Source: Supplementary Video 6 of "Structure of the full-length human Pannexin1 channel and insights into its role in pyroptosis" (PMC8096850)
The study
The authors model the structure of PANX1, a large-pore ATP-release channel, by cryo-EM and simulation. They also test what it does in human macrophages under immune stimulation, by knocking it down or overexpressing normal and mutant forms.

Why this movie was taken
It belongs to a live-imaging set comparing macrophages carrying scrambled control shRNA (Videos 1-3) with two PANX1 knockdowns (shRNA-1, Videos 4-6; shRNA-2, Videos 7-9). This one is shRNA-1. Macrophages were derived from the THP-1 monocyte line with PMA and fed pHrodo red E. coli bioparticles. Grey is phase contrast; red is the pHrodo particle dye, which generally brightens in acidic compartments. Single panel, IncuCyte S3, 10x objective. Imaging began 10 h after phagocytosis, stated as hourly for 3 days; the printed clock runs from 0d 0h 0m to 2d 23h 30m over 74 frames. Playback is 3 frames per second. No scale is given.

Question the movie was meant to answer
What happens to the shape, contents and survival of PANX1-knockdown macrophages over three days after taking up bacterial particles?

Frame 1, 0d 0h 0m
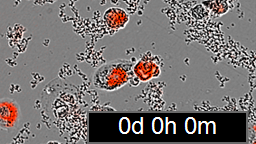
These are THP-1 cells that PMA has turned into adherent macrophages, ten hours after being offered pHrodo-labelled E. coli particles. A macrophage wraps such particles in membrane, and the resulting phagosome acidifies as proton pumps act and lysosomes fuse with it, so pHrodo brightens with delivery into acidic compartments. PANX1, a plasma-membrane channel, is known from other work to release ATP, particularly after caspases cut off its C-terminal tail in apoptosis; that ATP can signal to purinergic receptors. Here shRNA-1 lowers PANX1, and the movie asks how loaded cells then hold their shape, cargo and viability.

Uptake and acidification are already well advanced: several macrophages are packed with strong pHrodo signal, while the granular clumps between them, probably uningested particles in near-neutral medium, stay almost dark. In the central oval cell the acidic cargo is gathered to one side of granular cytoplasm, as expected if phagosomes have moved inward. Its neighbour is compact and lobed, with rounded protrusions at its edge, which could mean blebbing and early death, or just a contracted cell with particles attached. A broad, thinly spread cell nearby has little pHrodo signal; it may have eaten little, or lost acidity or integrity. One frame cannot decide.

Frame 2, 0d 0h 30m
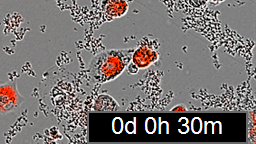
The loaded macrophages are still remodelling their edges while holding their acidic cargo, so at least some have working cytoskeletons. Against the uningested clumps, which keep their arrangement as the whole field shifts, the oval cell has changed shape: its far side has thinned and it reaches toward its compact neighbour with a flat, angular margin. Actin-driven spreading probably explains this. The cell at the left has also drawn out a pointed, thin edge.

The compact neighbour has lost most of its lobes and rounded up more smoothly, with a faint veil at its outer edge, although one rounded body persists between the pair. Smoothing within half an hour makes reversible contraction or bleb retraction plausible, weakening the early-death reading without excluding it. pHrodo stays strong in both cells, giving no sign of lost acidity. The broad, pale cell barely changes, consistent with either quiescence or death.

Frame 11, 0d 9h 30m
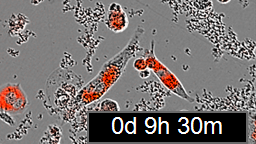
The two central macrophages have polarised and spread, keeping strongly acidic cargo while they reorganise their cytoskeletons. The compact neighbour already has short processes at both ends by 2.5 h, lengthens them over the next hour and is a bipolar spindle by 5.5 h, so my early-death reading of it was wrong. The oval cell lengthens more gradually, with one end reaching the broad pale cell and the other a long, thin, cargo-poor extension. Its phagosomes now sit in two groups either side of a clearer zone, probably the nucleus, as expected if cargo is redistributed along a stretched cell.

From about 4.5 h a pair of rounded, pHrodo-bright lobes sits at the neighbour's upper end, and the outer one stands out further from 6.5 h. They could be shed cell fragments, persistent lobes, or small separate cells that were part of the lobed mass from the start; a connection can't be excluded. The upper macrophage becomes oval without spreading and gains a pHrodo-poor cap. The broad pale cell keeps its place and outline for nine hours, favouring a dead or inactive cell. Without the control, none of this can be assigned to PANX1 loss.

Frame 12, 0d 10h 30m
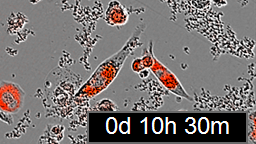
The spindle-shaped macrophage and the rounded material at its upper end are persistently distinct. The inner of the two pHrodo-bright lobes, which blurred into the cell's cargo an hour ago, has a sharp outline again, as it had at 7.5 to 8.5 h, and the spindle narrows beside it. This favours a lasting two-lobed body over a new separation: perhaps small cells or corpses lying against the spindle, or cargo-loaded fragments pinched off earlier. A thin connection could still be hidden. Both lobes keep strong pHrodo, so they probably still enclose acidic compartments, whereas the small round body beneath them stays dark.

The spindle itself keeps both tips and two cargo groups flanking its probable nucleus, so carrying these bodies has not disturbed its shape. The elongated oval cell likewise holds its cargo but has tapered at its lower end, consistent with continued cytoskeletal tension. The upper macrophage has become shorter and rounder without spreading.

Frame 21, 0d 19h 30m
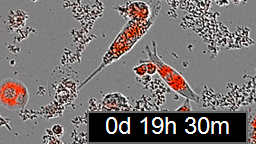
The elongated macrophage is now migrating rather than just stretching. Its rear tapers from about 15.5 h; between 17.5 and 19.5 h the cell body advances toward the upper macrophage, leaving a long, thin tail still touching the broad pale cell. Actomyosin contraction behind a persistent rear adhesion would probably produce this. The two cargo groups have merged into one granular mass still carrying pHrodo signal, so acidic compartments travel with the body.

The upper macrophage isn't inert, as its earlier rounding suggested: it lengthens at 16.5 h, shifts toward the elongated cell, and now sits rounded against its front. That could be adhesion or attempted engulfment, but fusion isn't shown.

The two-lobed body beside the spindle draws out a point at 16.5 h, rounds up, then points again, making a passive corpse less likely and a small living cell or contractile fragment more so. The spindle keeps its shape and cargo, its upper processes now more clearly forked.

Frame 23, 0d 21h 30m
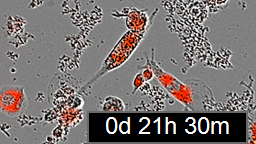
The spindle-shaped macrophage has abruptly changed its surface. After keeping a tapered lower end through 20.5 h, it now has a broad, almost transparent dome along that flank, bounded by a faint curved edge. This could be a fluid-filled membrane balloon, as seen in lytic death in other macrophages, or a very thin lamella spread by actin. Its curved outline and sparse contents resemble the veil around the broad pale cell, so I lean towards ballooning. The cargo against the dome has a ragged front but keeps strong pHrodo signal, so acidity is not obviously lost.

The two-lobed body's outer part swings away and grows a pointed process while the inner lobe stays round; they may be separate small cells or fragments. The elongated macrophage keeps its cargo and contact with the upper cell, but its tail has broadened. A pHrodo-bearing granular mass, probably a cell, has come up against the broad pale cell, whose surroundings are thus no longer quiet. The cell at the left has pulled in its round margin to an angular edge.

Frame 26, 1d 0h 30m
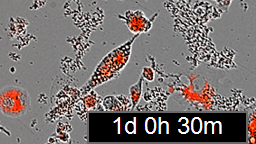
The former spindle has advanced into the thin dome, which now looks more like an actin-spread lamella than the balloon I favoured. Its cargo gathers around a clear, round compartment, probably the nucleus, by 22.5-23.5 h, while its old upper end thins into branched, beaded strands resembling retraction fibres, with a small pHrodo-positive piece among them. Lytic collapse stays possible: the bright margin has gone and a second clear compartment, perhaps a vacuole, has appeared. Retained pHrodo signal shows no obvious loss of acidity but doesn't prove survival.

The left cell's broad, round margin returns by 22.5 h, so thin veils can be reversible spreading.

The elongated macrophage reverses, refilling its tail with cytoplasm and drawing away from the upper cell until only a thin neck joins them. This favours adhesion over fusion or completed engulfment. Many small pale vesicles now dot its body and line its tail, so mild vacuolation, probably of phagolysosomes, is established about a day into the movie while the cell still moves. The two-lobed body parts into a slender, tailed member and a rounded one, each with acidic cargo but linked by a process, strengthening the case for two small living cells.

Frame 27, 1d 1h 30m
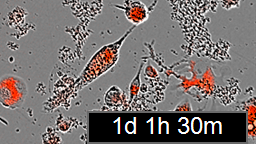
The former spindle is remodelling rather than simply collapsing. Its beaded strands have drawn into a straighter branching cord, and the small pHrodo-positive piece now sits at the branch point, joined to the body. That favours retraction fibres or processes under tension over detached debris, though shrinking membrane remnants could look similar. Its cargo stays acidic but is spread into ragged prongs, and the clear compartment, still holding the same dark spots (nucleoli, perhaps), has lost its upper rim. Survival remains unclear.

The elongated macrophage keeps backing away from the upper cell, shortening its body while the neck stretches without breaking, a sign of strong adhesion. The upper cell rounds up more smoothly but keeps its side processes.

The two small cells have separated: the rounded one slides away and the slender one reaches toward the cord instead, so they act independently. The pHrodo-bearing cell by the broad pale one is no longer there; it may have migrated or been engulfed by the elongated macrophage, but neither was seen.

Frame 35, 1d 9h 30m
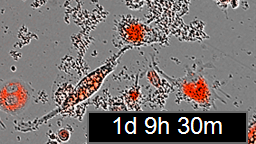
The former spindle is pulling its contents into one compact mass. Its ragged, pHrodo-bright prongs draw in between 2.5 and 5.5 h, the cord thins and loses its acidic cargo, and straight retraction-like fibres remain on the far side. After that the mass barely moves. Contraction by a living cell fits the inward transport, but its later stillness and the loss of the clear compartment leave a collapsed, dying cell possible; retained acidity doesn't decide.

The upper macrophage reorganises in steps. From about 4.5 h its cargo sits off-centre beside a widening pHrodo-poor crescent; a thin margin reaches out there by 8.5 h, and an hour later a ragged granular fringe surrounds the cell. The gradual approach suggests flattening, though surface breakdown is possible; its cargo stays acidic.

The elongated macrophage becomes strongly vacuolated: its small pale compartments, perhaps swollen phagosomes, enlarge to occupy much of the body from about 4.5 h. It keeps its neck, refills it from about 6.5 h and sends out a long tail opposite.

The slender small cell shuttles up and down, rejoining its partner at 4.5 h, so it was alive and motile; it now has a granular fringe too. The left cell's cargo rings two clear compartments, nuclei or vacuoles.

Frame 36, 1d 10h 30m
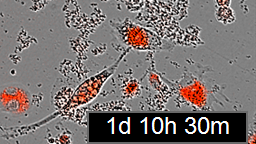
The upper macrophage is spreading again, so last hour's ragged fringe was more likely the start of flattening than surface breakdown. Thin, veil-like margins now extend from both sides, as actin-driven lamellae would, while its acidic cargo stays compact and off-centre. A beaded strand runs from its underside to the small cell on the cord; this could be a stretched process carrying particles or vesicles, though a fragmenting one would also look beaded.

The tailed small cell has lost its upright process and moved up, clear of the granular clumps, as a round body with its fringe intact. That points to retraction and movement, with the fringe either attached particles or blebs. Its partner has lost its crisp oval outline and its pHrodo signal is concentrated at one end, through cargo redistribution or partial loss of acidity.

The elongated macrophage lengthens its tail further and keeps its pale compartments and neck. The former spindle keeps strong pHrodo and its fibres, with only slight reshaping, so its survival remains unresolved.

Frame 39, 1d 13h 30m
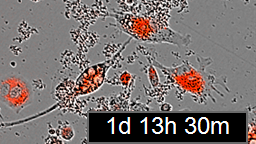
The former spindle is probably alive: after hours of near-stillness its cargo loosens and a thin sheet spreads between body and cord, edged by a smooth concave margin by 12.5-13.5 h. That looks like adhesion and actin-driven re-spreading, making the collapsed, dying cell I kept open less likely.

The upper macrophage polarises, pushing out a broad, granular lamella on one side while its acidic cargo stays behind near pale vesicles. Its beaded strand is already broken by 11.5 h, fitting a fragmenting process. The neck to the elongated macrophage thins, cannot be traced at 12.5 h and is back at 13.5 h, so it either detached and re-formed or became too thin to see.

The elongated macrophage shortens its body and draws its tail into a smooth cord, while its pale compartments grow rounder and larger, probably swelling or fusing phagosomes.

The small cell by the cord regains a crisp spindle with pHrodo along it, arguing against lasting acidity loss. Its former partner expands its fringe at 11.5 h, then loses most of it, so shed particles or transient protrusions fit better than progressive blebbing.

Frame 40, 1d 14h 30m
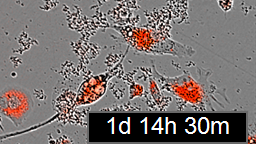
The upper macrophage continues to polarise. Its lamella reaches slightly farther while its acidic cargo stays behind, and a second pHrodo-positive punctum now lies well inside the lamella, beside a clear, dark-rimmed compartment, while the first punctum keeps its place near the margin. A single phagosome or lysosome was probably carried out along microtubules, though local acidification could also light up a particle already there. At the rear, two pale vesicles stand out, so vacuolation and active spreading coexist in this cell.

The former spindle holds its re-spread sheet and smooth concave margin, and granules, some weakly pHrodo-positive, now occupy the sheet. This supports a living, adherent cell.

The rounded small cell moves quickly toward its slender former partner and becomes angular, so it is still motile. The slender one tilts and loses its bright outline, probably by flattening, and keeps its acidic cargo.

The elongated macrophage keeps its swollen compartments, tail and neck, suggesting its vacuolation is not rapidly lethal.

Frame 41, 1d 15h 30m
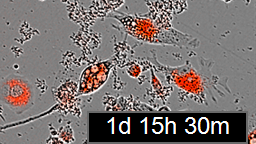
The small cells keep remodelling independently. The rounded one has given up its angular outline and moved up against the cord, with a bright, rounded margin and acidic cargo toward one side; the slender one now tapers into a dark process that reaches the cord while its base stays among granular clumps. Actin-driven adhesion and contraction probably explain both, and retained pHrodo signal gives no sign of lost acidity.

The upper macrophage becomes more vacuolated at its rear, where several small pale vesicles now crowd around one bright vesicle that persists from the last hour, yet its opposite lamella stays extended. The punctum deep in that lamella is gone, and one now lies at the cargo's edge. This could be the same compartment returning, but an hourly gap can't show it.

The elongated macrophage keeps its swollen compartments and tail, but its neck now ends around a granular clump, with only a faint strand beyond, so its link to the upper cell has weakened or broken. The former spindle holds its re-spread sheet.

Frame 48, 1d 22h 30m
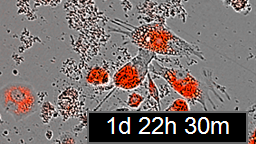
The elongated, vacuolated macrophage has collapsed into a compact body, while a newly arrived macrophage migrates past it. The vacuolated cell keeps its tail and pale compartments to 17.5 h, but by 19.5 h it is round and tailless; the compartments then become hard to distinguish, and its outline is less regular by 22.5 h. They may have shrunk, or be hidden as the rounded cell packs its cargo together. Detachment and contraction fit, but so does early death, so my suggestion that its vacuolation was well tolerated is now less secure. Its pHrodo signal stays strong.

The newcomer, already heavily loaded beside the left cell at 18.5 h, arrives where the vacuolated cell's tail had lain, so the tail's withdrawal itself is hidden. It leads with a broad, cargo-poor lamella and carries its acidic cargo behind. By 22.5 h its front reaches the upper macrophage, its body has rounded and a thin tail trails, as in actin-driven migration.

The upper macrophage gains pale vesicles around its cargo yet keeps its lamella and rear fibres. Small pale vesicles now also stand out at both ends of the former spindle, so a second cell that is still spread is vacuolating mildly. Both small cells keep reshaping, the rounded one extending and losing a stalk.

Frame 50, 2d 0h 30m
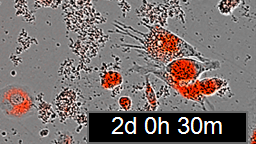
The newcomer macrophage keeps migrating, squeezing between the upper macrophage and the former spindle. By 23.5 h its rounded body has moved in under the upper cell while its long tail still holds. An hour later the tail is gone and a thin sheet reaches out ahead, consistent with actin-driven protrusion followed by rear release. Its compact acidic cargo now sits in the former spindle's concave side, hiding that cell's probable nucleus. A dark curved rim with clear crescents surrounds it; this is probably its own thin margin or overlap, since engulfment isn't shown.

Another pHrodo-bright cell now abuts the former spindle, probably the one previously just below it, so loaded macrophages are clustering. The upper macrophage shifts toward its lamella, leaving longer retraction fibres; its vacuolation persists without stopping movement.

The collapsed vacuolated cell shifts relative to the clumps but stays round and pHrodo-bright; weak adhesion or residual motility could explain this, so its survival is unresolved.

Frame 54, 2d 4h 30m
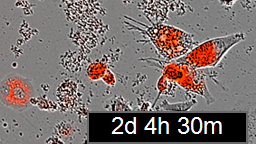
The newcomer macrophage is leaving the cluster it squeezed through. Its rounded body moves out of the former spindle's concave side by 1.5 h, then stretches along a pointed lamella that broadens by 4.5 h, its acidic cargo trailing. The earlier dark rim was therefore contact or overlap, not engulfment.

The second loaded cell rounds up at the former spindle's lower end and by 3.5 h overlies its middle; an hour later a similar body sits at the opposite end. It probably crawled across, though uptake can't be excluded. As it moves, it covers and uncovers the former spindle's pale vesicles, which show at the upper end at 1.5 h and at the lower end by 4.5 h, so this change need not mean their contents have shifted.

The slender small cell curves a process to the former spindle, then pulls its body up against it, leaving a taut tail. A thin, nearly pHrodo-free cell comes into view below the former spindle by 4.5 h, so not every motile cell here carries much acidic cargo. The collapsed vacuolated cell moves away from its attached granules as the rounded small cell joins it by 2.5 h. That favours residual motility over death. Strong pHrodo persists in the loaded cells.

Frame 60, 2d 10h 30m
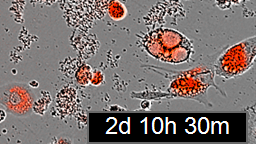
The upper macrophage is undergoing gross vacuolation. Its scattered pale vesicles give way to a few rounded compartments by 7.5-8.5 h, and three large ones now crowd its strongest pHrodo signal into the partitions between them. Phagolysosomes probably fuse with each other and swell with fluid; their faint pHrodo could be diluted cargo or signal from cytoplasm above and below. The cell rounds up, and its long fibres shorten to stubs, so it has lost the lamella it kept through milder vacuolation. Smaller vesicles also line the former spindle.

The second loaded cell crawls off the former spindle, reaching the granular clump above by 7.5 h, so engulfment is ruled out if I have followed it correctly. The newcomer pulls away from 8.5 h, drawing out a strand and a pHrodo-positive process from the former spindle, then moves partly back. The pHrodo-poor thin cell glides along beneath the former spindle throughout, as a long, tapered body. The slender small cell, still distinct at 9.5 h, can no longer be separated from the former spindle: overlap or uptake.

The collapsed cell's pHrodo weakens late and turns patchy, suggesting failing acidity or dispersed cargo, so its survival is again in doubt.

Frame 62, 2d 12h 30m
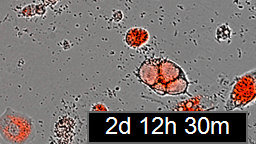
Between 11.5 and 12.5 h the loose material breaks up and clears while spread macrophages stay in place, an accidental adhesion test. Most granular clumps have become scattered single particles as the whole field shifts, and the companion recordings, controls included, clear at the same clock time, so plate handling or a fluid change is far more likely than cell activity. This supports my reading of most clumps as uningested aggregates.

The collapsed cell, already patchy in pHrodo, is gone, while its rounded companion apparently remains. It had lost firm adhesion and was probably dying, which weakens my residual-motility reading, though detachment alone doesn't prove death.

The upper macrophage stays anchored by short stalks as its vacuoles keep expanding. Its left compartment swells where small vesicles were crowded, as fusion would produce, squeezing strong pHrodo signal into thin seams. Its intact outline argues against lysis so far.

By 11.5 h, before the disturbance, the second loaded cell has shifted toward the upper macrophage, the newcomer has drawn farther away, and the pHrodo-poor thin cell has moved out from beneath the former spindle, stretched into a long process with one end still at its edge.

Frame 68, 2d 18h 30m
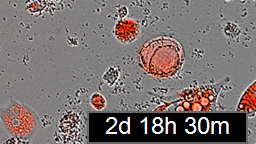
The upper macrophage turns into a thin shell around giant vacuoles, probably through fusion and fluid swelling of phagolysosomes. Its four compartments become one large and one smaller by 13.5 h, and by 16.5 h one vacuole nearly fills the cell, ringed by small vesicles. The cell's projected area grows by about a third between 12.5 and 18.5 h. The strong pHrodo seams disappear, leaving a diffuse, weaker signal, but the signal summed over the whole cell does not fall, so dispersal and dilution of cargo in a larger volume explain the fading better than a general loss of acidity. At 18.5 h a second large compartment overlaps the first, so fusion was incomplete or another vacuole has swollen. The cell also loses most of its stalks, and its internal seam changes orientation between 13.5 and 15.5 h, suggesting weakened adhesion and rolling. Its continuous outline still argues against lysis.

The former spindle is vacuolating too: its vesicles enlarge markedly from 15.5 h, yet by 18.5 h it extends a thin, pointed sheet and a pHrodo-positive process, so moderate vacuolation still permits actin-driven spreading. The second loaded cell approaches the upper macrophage, then moves away, rounded and pHrodo-bright.

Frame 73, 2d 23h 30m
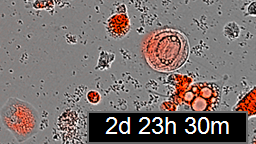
The upper macrophage ends the movie grossly vacuolated and probably barely attached, but not visibly burst. It bulges to one side at 20.5 h, then rounds again as its inner compartment shrinks to a small oval lined with vesicles, perhaps through fluid loss or a change in orientation. In the last frame its pHrodo signal spills past its outline while its neighbours' stays aligned, so the cell probably moved between the two exposures rather than leaking cargo.

The former spindle's vacuoles keep enlarging, probably by fusion, and its pointed sheet becomes hard to see by 23.5 h. Its pHrodo-positive process rounds into a distinct body at 20.5 h, so it was probably a small cell. A ragged, pHrodo-bright mass then appears against the spindle within an hour: an arriving cell or expelled cargo.

A pHrodo-poor granular "clump" nearby stretches, becomes bilobed and turns angular, so at least this one is a motile cell, correcting my uningested-aggregate reading. The left cell still spreads its veil. Vacuolation and survival thus coexist here, but PANX1's role needs the control.

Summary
Macrophages enclose bacterial particles in phagosomes that acidify and brighten pHrodo. Several PANX1-knockdown cells were already heavily loaded at 0d 0h. During the first day they spread and migrated with their cargo: the compact central cell became a spindle by 0d 5h 30m, and the elongated cell advanced by 0d 19h 30m, then reversed. Their cytoskeletons and adhesions were therefore working.

Small pale vesicles, probably swelling phagolysosomes, dotted the elongated cell by about 1d 0h 30m, occupied much of its body from 1d 4h 30m and grew large by 1d 13h 30m; it rounded up by 1d 19h 30m. The upper cell gathered vesicles from 1d 11h 30m while keeping its lamella, and the former spindle by 1d 22h 30m. On day three the upper cell's compartments enlarged from about 2d 7h 30m, probably by fusion and fluid influx; one nearly filled the cell by 2d 16h 30m as stalks were lost and pHrodo became diffuse. The former spindle's vacuoles enlarged from 2d 15h 30m. The collapsed elongated cell vanished as loose material was cleared, probably by handling, by 2d 12h 30m. The left cell stayed spread to the end.

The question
Loaded cells spread, polarise and move into day three; some then vacuolate and round up. Acidic signal persists for three days. In the swollen upper cell it becomes diffuse, but its total does not fall, so the cargo is dispersed rather than plainly neutralised. Several cells are clearly alive on day three and no unequivocal lysis is seen; the upper cell's final viability and the collapsed cell's death remain uncertain.

The companion recordings give the contrast. In the scrambled controls the main loaded cells become ragged, still masses and lose most pHrodo signal: within about two hours, near 0d 7h 30m in Video 2 and 0d 12h 30m in Video 1, and gradually by 0d 15h 30m in Video 3. The authors call these cells dying. Video 4 (shRNA-1) and Video 7 (shRNA-2) instead show pHrodo-bright, vacuolated cells to the end. Persistence therefore goes with PANX1 knockdown by two shRNAs, although few chosen cells and no viability dye or rescue limit the claim. In HeLa cells, PANX1 knockout slows ATP loss during apoptosis without preventing death (PMC7556867), so delayed collapse need not mean that death was blocked.

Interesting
1. Vacuolation builds over days in several knockdown cells. The controls collapse first, so vacuoles may reflect long survival with a load rather than a direct PANX1 role. Failed shrinkage is possible: macropinosomes in macrophages shrink through sodium and chloride exit (PMC9203271), and impaired lysosome fission enlarges lysosomes (PMC8610251). Confidence is high for vacuolation, low for origin. Track LAMP1 and preloaded dextran beside a death dye, rescue with shRNA-resistant PANX1, and compare with controls kept alive by a death inhibitor.

2. The left cell stays spread without giant vacuoles. Its pHrodo weakens from about 1d 7h as its cargo spreads over a larger area, while its total changes little through 2d 11h 30m, so spreading explains much of the dimming. Lower load, better digestion or weaker knockdown could explain its fate. Confidence is moderate for the difference, low for the cause. Measure load, PANX1 level and a ratiometric pH reporter in each cell.

3. Small pHrodo-bearing bodies move independently (1d 1h 30m onward). They may be small macrophages or motile fragments carrying phagosomes. Movement is convincing; identity isn't. A live nuclear dye, membrane label and faster, higher-magnification imaging would distinguish them.

